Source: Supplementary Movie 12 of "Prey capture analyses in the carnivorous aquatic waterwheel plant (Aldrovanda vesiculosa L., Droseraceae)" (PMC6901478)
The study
The authors film encounters between single snap-traps of an Australian ecotype of Aldrovanda vesiculosa and live water fleas, Daphnia longicephala. A trap has two lobes joined by a midrib, with infolded toothed rims; touch-sensitive trigger hairs lie inside. Daphnia swim with their second antennae and carry a tail spine.

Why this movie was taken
It is one of 14 recorded prey capture attempts (number 12). One trap from the seventh whorl was cut off and fixed with modelling clay in a 3 ml water-filled cuvette at 24 °C, with about 8 Daphnia per ml; the prey were 6 days old. Single greyscale view through a horizontal stereomicroscope, no fluorescent markers. Several animals may be in view, some out of focus. Recorded at 1,000 frames per second, playback 20 frames per second; whether the file keeps every recorded frame, and which part of the encounter it covers, is not certain. Scale bar 1 mm.

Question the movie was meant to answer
How do the water flea and the trap lobes move during the encounter, and what becomes of the animal?

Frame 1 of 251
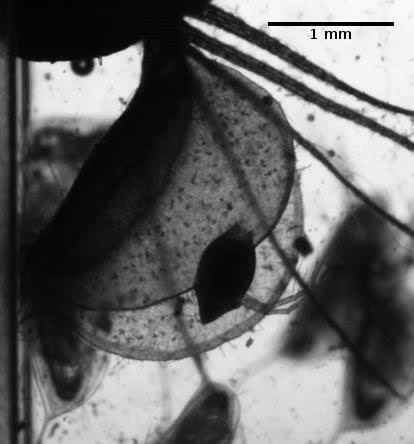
The system is a touch-triggered plant trap facing a swimming crustacean. Two thin lobes are hinged along a midrib, which lies along the thick, dark side of the trap. Fine dark specks across the translucent lobes are probably glands and small hairs, and the long dark strands are stiff bristles that arise beside the trap. In Aldrovanda, bending a trigger hair inside the lobes fires an action potential. Motor cells near the midrib then lose turgor, the midrib bends and releases stored elastic stress, and the lobes swing shut within tens to about a hundred milliseconds. Daphnia row with jerky strokes of their second antennae, so the recording tests whether such a stroke springs the trap and whether the animal can leave before the rims meet.

The trap is now open and apparently unfired, because the two lobe rims stand well apart. One Daphnia is at the gape. It appears as a dense, lens-shaped body, probably because it is seen end-on, with a forked second antenna spread past the outer rim. Whether it is already between the lobes or only overlaps them in this view is unclear, and no trigger hair contact is visible. Several blurred Daphnia nearby lie outside the focal plane.

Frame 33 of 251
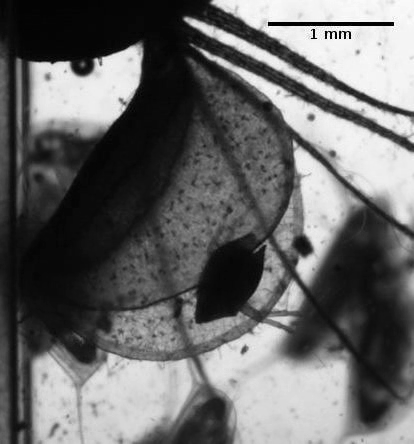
The trap stays unfired while the Daphnia at its gape reaches forward with its antennae and starts to pull. Muscles first spread the outer second antenna, one branch swinging headward until it reaches furthest about midway through the interval. Its branches then begin to draw back toward the tail, which fits the end of a recovery followed by the start of a power stroke. Faint branched strands also appear through the translucent near lobe, so the other antenna is probably reaching between the lobes. The rear of the carapace shows greyed through that lobe too, so part of the body probably lies inside the gape. The body tilts by only about 10 degrees, and a narrow bright slit opens at its rear, probably between body parts exposed as the animal turns. The movement gives little net travel.

Both lobe rims hold their positions about 0.45 mm apart in this view, so no closure has begun. Either no trigger hair has been bent effectively, or one was bent very recently and the response is still in its delay. If every recorded frame is kept, only about 32 ms has passed.

A second Daphnia swims up past the far end of the midrib with its tail spine trailing. It overlaps the trap in this view, but nothing shows that it entered.

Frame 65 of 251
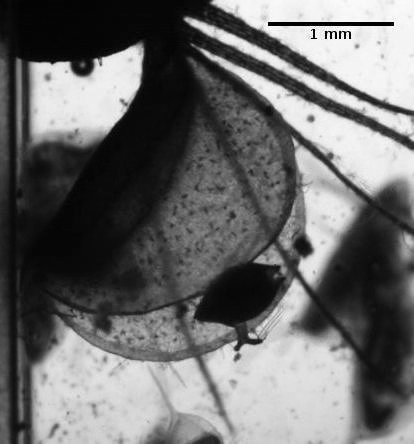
The Daphnia pulls through its stroke and turns outward in the gape, and the trap still does not snap. The branches of the outer antenna sweep tailward beside the outer rim, while the inner antenna sweeps the same way behind the translucent near lobe and reaches its rim. The body turns by about 30 degrees, mostly early in this pull, and its rear slides out from behind the near lobe. In the last part of the interval the outer antenna folds forward toward the head with its setae trailing tailward, as water drag would bend them in a recovery stroke. The body shifts about 0.15 mm toward the outer rim.

The near lobe creeps about 0.04 mm toward the far rim while the animal turns, then holds. The far rim stays put and the midrib does not swing outward, so this is probably the body or inner antenna pushing the thin lobe rather than closure. With one antenna beating between the lobes, a trigger hair may well be bent now, although no contact can be seen.

The second Daphnia has passed behind the trap, where it shows as a blurred shadow through the lobes, and another below the trap is moving away.

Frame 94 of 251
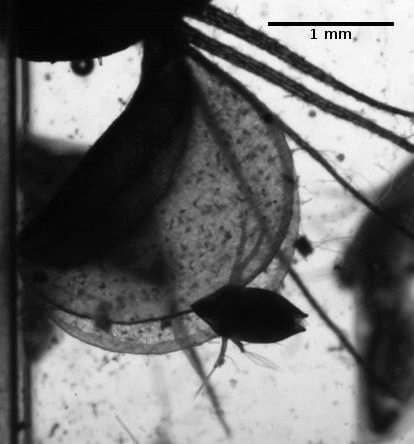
The trap fires, and most of its fast movement is over in about 8 ms if every frame is kept. A few milliseconds into the interval both rims jump toward each other, taking the projected gap from about 0.40 to 0.31 mm. Convergence then slows, reaching about 0.27 mm. Over the same period the free end of the midrib swings outward by roughly 0.1 mm. This fits the known mechanism, in which turgor changes in motor zones beside the midrib release stored stress and the midrib flexes (PMC8150269). The Daphnia's inner antenna shows clearly through the near lobe, so it reaches between the lobes and is the likeliest trigger, although no hair contact is visible.

The snap jerks the animal. In those same 8 ms its body turns by about 30 degrees and shifts about 0.1 mm outward, then slips a little further. Its outer antenna is unfolding forward at that moment, as in a recovery, so rowing is a poor explanation. A push from the lobes, or from water they displace, is more likely. Both antennae then spread. The body now projects past the outer rim, with the inner antenna still overlapped by the trap, so escape is undecided.

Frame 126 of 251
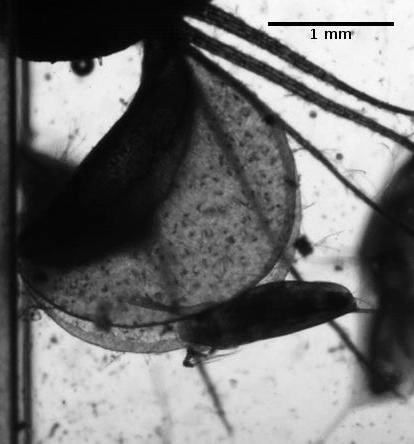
The Daphnia beats both second antennae and pitches over, and its head stays at the gape. The inner and outer antennae sweep tailward together and fold by mid-interval, then start forward again. The inner one already reaches past the head between the lobes, while the outer one is still folded beside the head. This is a power stroke with its recovery under way. The drag probably supplies the turning force. The apparent body length grows from roughly 0.8 to 1.4 mm as the foreshortened view becomes a long profile, so the outward reach of the rear is mostly rotation, and the head end shifts only slightly along the rims. The tail spine emerges at the notch, which confirms that the notch is the rear of the carapace.

The lobes converge much more slowly than during the snap, the projected gap falling from about 0.27 to 0.23 mm. The midrib has probably released most of its fast energy, or the body is resisting the lobes. The inner antenna still shows through the near lobe and the outer one projects past the far rim, so the animal probably straddles the gape, neither enclosed nor free.

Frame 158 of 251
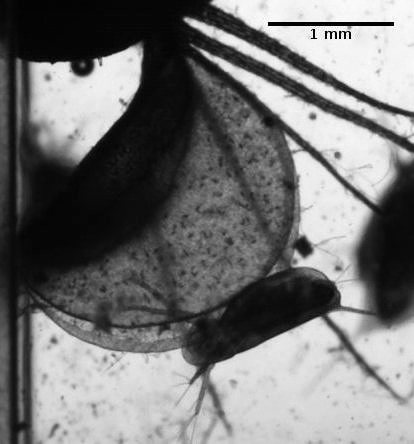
The trap's fast closure has ended, and the Daphnia, still astride the gape, resets its antennae for another stroke. The rims hardly move, about 0.2 mm apart beside the head. Either the midrib has largely spent its stored stress, or the head and inner antenna are wedging the lobes apart. The nearly still rims cannot separate the two.

The outer antenna unfolds and spreads its swimming setae early in the interval, while the branches of the inner one separate behind the translucent near lobe. Both then stay spread, which completes the recovery. No new power stroke follows.

Meanwhile the animal keeps turning slowly. Its rear tilts toward the trap by roughly 10–15 degrees, the head slips about 0.1 mm outward, and a roll exposes the clear carapace margin. Leftover momentum is a weak explanation in water at this size. Probably the rims hold the inner antenna and make it a pivot. Nothing shows the body being drawn in.

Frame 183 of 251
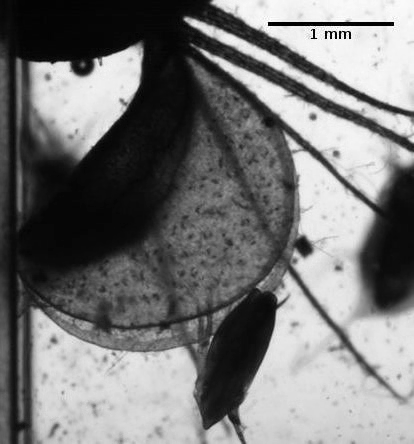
The Daphnia is swinging its head out of the gape and drawing most of its inner antenna from between the lobes. Its head end moves about 0.6 mm away from the trap while its rear swings in to the outer rim, a turn of roughly 45 degrees that is fastest mid-interval and then slows. The inner antenna sweeps tailward and its branches fold together, while the outer one still points away from the trap. A stroke on the trap side alone would turn the head outward, perhaps helped by pushing against the lobe. The animal also rolls, as the foreshortened tail spine shows.

The inner branches slide along the rim, which weakens my idea that the lobes held them as a fixed pivot. Their tips still overlap the trap, so escape is likely but incomplete. The rims do not spring shut behind the departing head. They narrow by only about 0.015 mm, so the head was probably not propping them far apart. More likely, the midrib's rapid movement has spent itself, leaving a slow narrowing, although the antenna could still be a small obstruction.

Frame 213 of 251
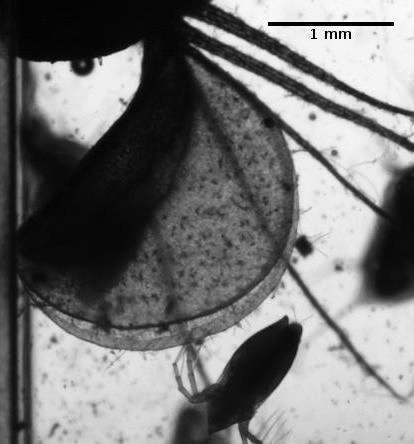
The Daphnia frees its body from the rim, but the inner antenna still links it to the trap. Its bent branches slide outward early on, then their setae-bearing tips stay at the outer rim while the rear swings about 0.3 mm away. The head barely shifts, so the body turns by roughly 15 degrees around the head and antennal base. Setae may be snagged on the rim or its teeth, making a flexible tether, though tips merely touching it would look similar. The outer antenna respreads its setae, probably recovering for another stroke, and the shrinking tail spine shows continued roll.

The rims change little, narrowing by about 0.01 mm, and do not jump together where the body had covered them. With most of the inner antenna withdrawn, obstruction looks less likely, and the lobes are probably in a slow phase after the snap. The dark area growing beside the midrib is probably a blurred Daphnia behind the trap, so it is no evidence of renewed midrib bending.

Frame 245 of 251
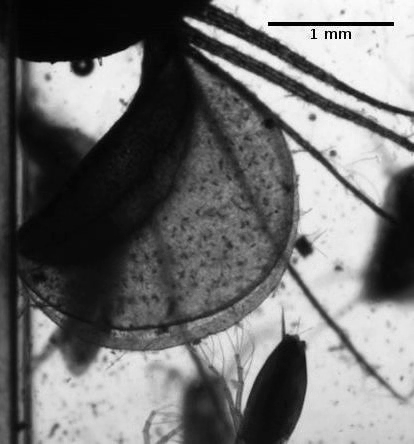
The Daphnia has pulled its inner antenna loose and is leaving the trap, so this capture attempt is failing. At first its body backs off while that antenna stretches out, its setae still converging on one spot at the outer rim. This supports a brief snag on the rim or its teeth. In the last third of the interval the branches sweep quickly tailward and the setae fan out freely, their tips barely reaching the rim. The drag of that stroke probably drives the head out of view and swings the body back by more than 20 degrees, as the tail spine reappears.

The lobes do not jump together with the gape empty, so the animal was not holding them far apart. They still creep, the gap losing about another 0.01 mm in this interval. Similar small losses have accumulated since the fast movement ended, which fits slow narrowing rather than a complete stop.

The dark body beside the midrib emerges past the rims as a blurred Daphnia, confirming that it was not the midrib bending further.

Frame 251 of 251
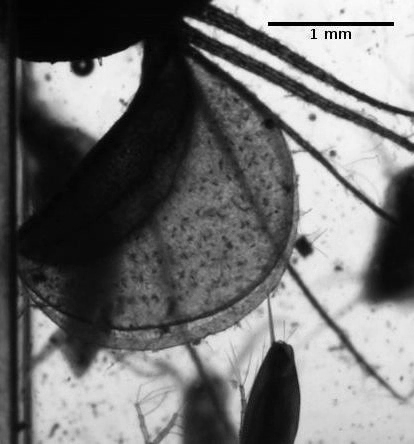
The Daphnia completes the stroke that frees it, and the trap loses its prey. The inner antenna's branches draw in against the flank, one disappearing behind the body outline, and their setae pull clear of the rim. No visible strand still links antenna to lobe, which supports a brief snag rather than a firm grip. The body moves only about 0.06 mm headward, away from the trap, but swings by roughly 10 degrees. The tail spine appears to lengthen from about 0.2 to 0.4 mm, so the animal is probably rolling or pitching the spine into the image plane. The spine's tip now overlaps the rim, but nothing shows it caught.

The lobes do not measurably move in these last few milliseconds. The trap ends empty, with its rims about 0.19 mm apart in this view, less than half the opening it began with. That offset alone does not show that closure failed, because in this study's Movie 1 a trap holding its prey also shows a pale strip between its rims tens of milliseconds after snapping. The prey was lost mainly because its body lay across and outside the rims, with only an antenna left between them. Whether these rims go on to meet, this movie cannot show.

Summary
The trap stores elastic stress in its midrib. In Aldrovanda, a touched trigger hair leads to turgor changes in motor zones beside the midrib, which release that stress, and the flexing midrib swings the lobes together (PMC8150269). Times assume every recorded frame was kept (1 ms each). From 0 to about 67 ms the trap is open while a Daphnia at the gape beats one antenna outside and one between the lobes. The near lobe creeps about 0.04 mm outward as the animal turns, but the far rim and midrib do not join in, so this is probably a push by the animal. The snap comes at about 67–75 ms. Both rims jump together, the midrib's free end starts swinging outward, and the projected gap falls from about 0.40 to 0.31 mm. It then narrows more slowly, to 0.23 mm by 125 ms and 0.19 mm by 250 ms. The Daphnia straddles the rims, swings its head out by about 180 ms, stays linked by antennal setae until roughly 235–245 ms, and leaves.

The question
The movie answers well on movement and clearly on immediate fate. The lobes snap within about 8 ms, then creep. The snap turns the animal by about 30 degrees and shifts it about 0.1 mm outward, and a power stroke then swings its body across the rims. It escapes by antennal strokes and body turning, perhaps helped by pushing on the lobe. The supplement also lists this attempt as unsuccessful. Trigger hair contact is never visible, so the cause of firing is inferred, with the antenna between the lobes the likeliest trigger. A single oblique view cannot give the true opening angle. Injury and later fate are unknown.

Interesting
First, the rims are still apart after the prey leaves, yet the gap keeps shrinking. Closure in 20–50 ms followed by slower narrowing is known in Aldrovanda (PMC7671111), and in Movie 1, a successful capture, a strip between the rims also persists and narrows for tens of milliseconds. I am sure of the fast and slow phases here, but not that closure was incomplete. Two-angle filming for minutes would settle it.

Second, the antennal setae converge on one spot at the rim before release. Rim teeth may briefly hold limbs, buying time for closure. A snag is likely but unproven, since touching tips would look similar. Close focus on the rim, or trimming teeth and comparing escape times, would test it.

Third, the body is jerked outward in the same 8 ms as the snap, while the visible antenna is unfolding forward rather than rowing. Lobe contact or expelled water may therefore push straddling prey out, so position at firing may decide capture. The timing is clear, but which of the two pushes is a guess. Tracer particles and immobile Daphnia-sized prey, with the trap triggered artificially, would test it.

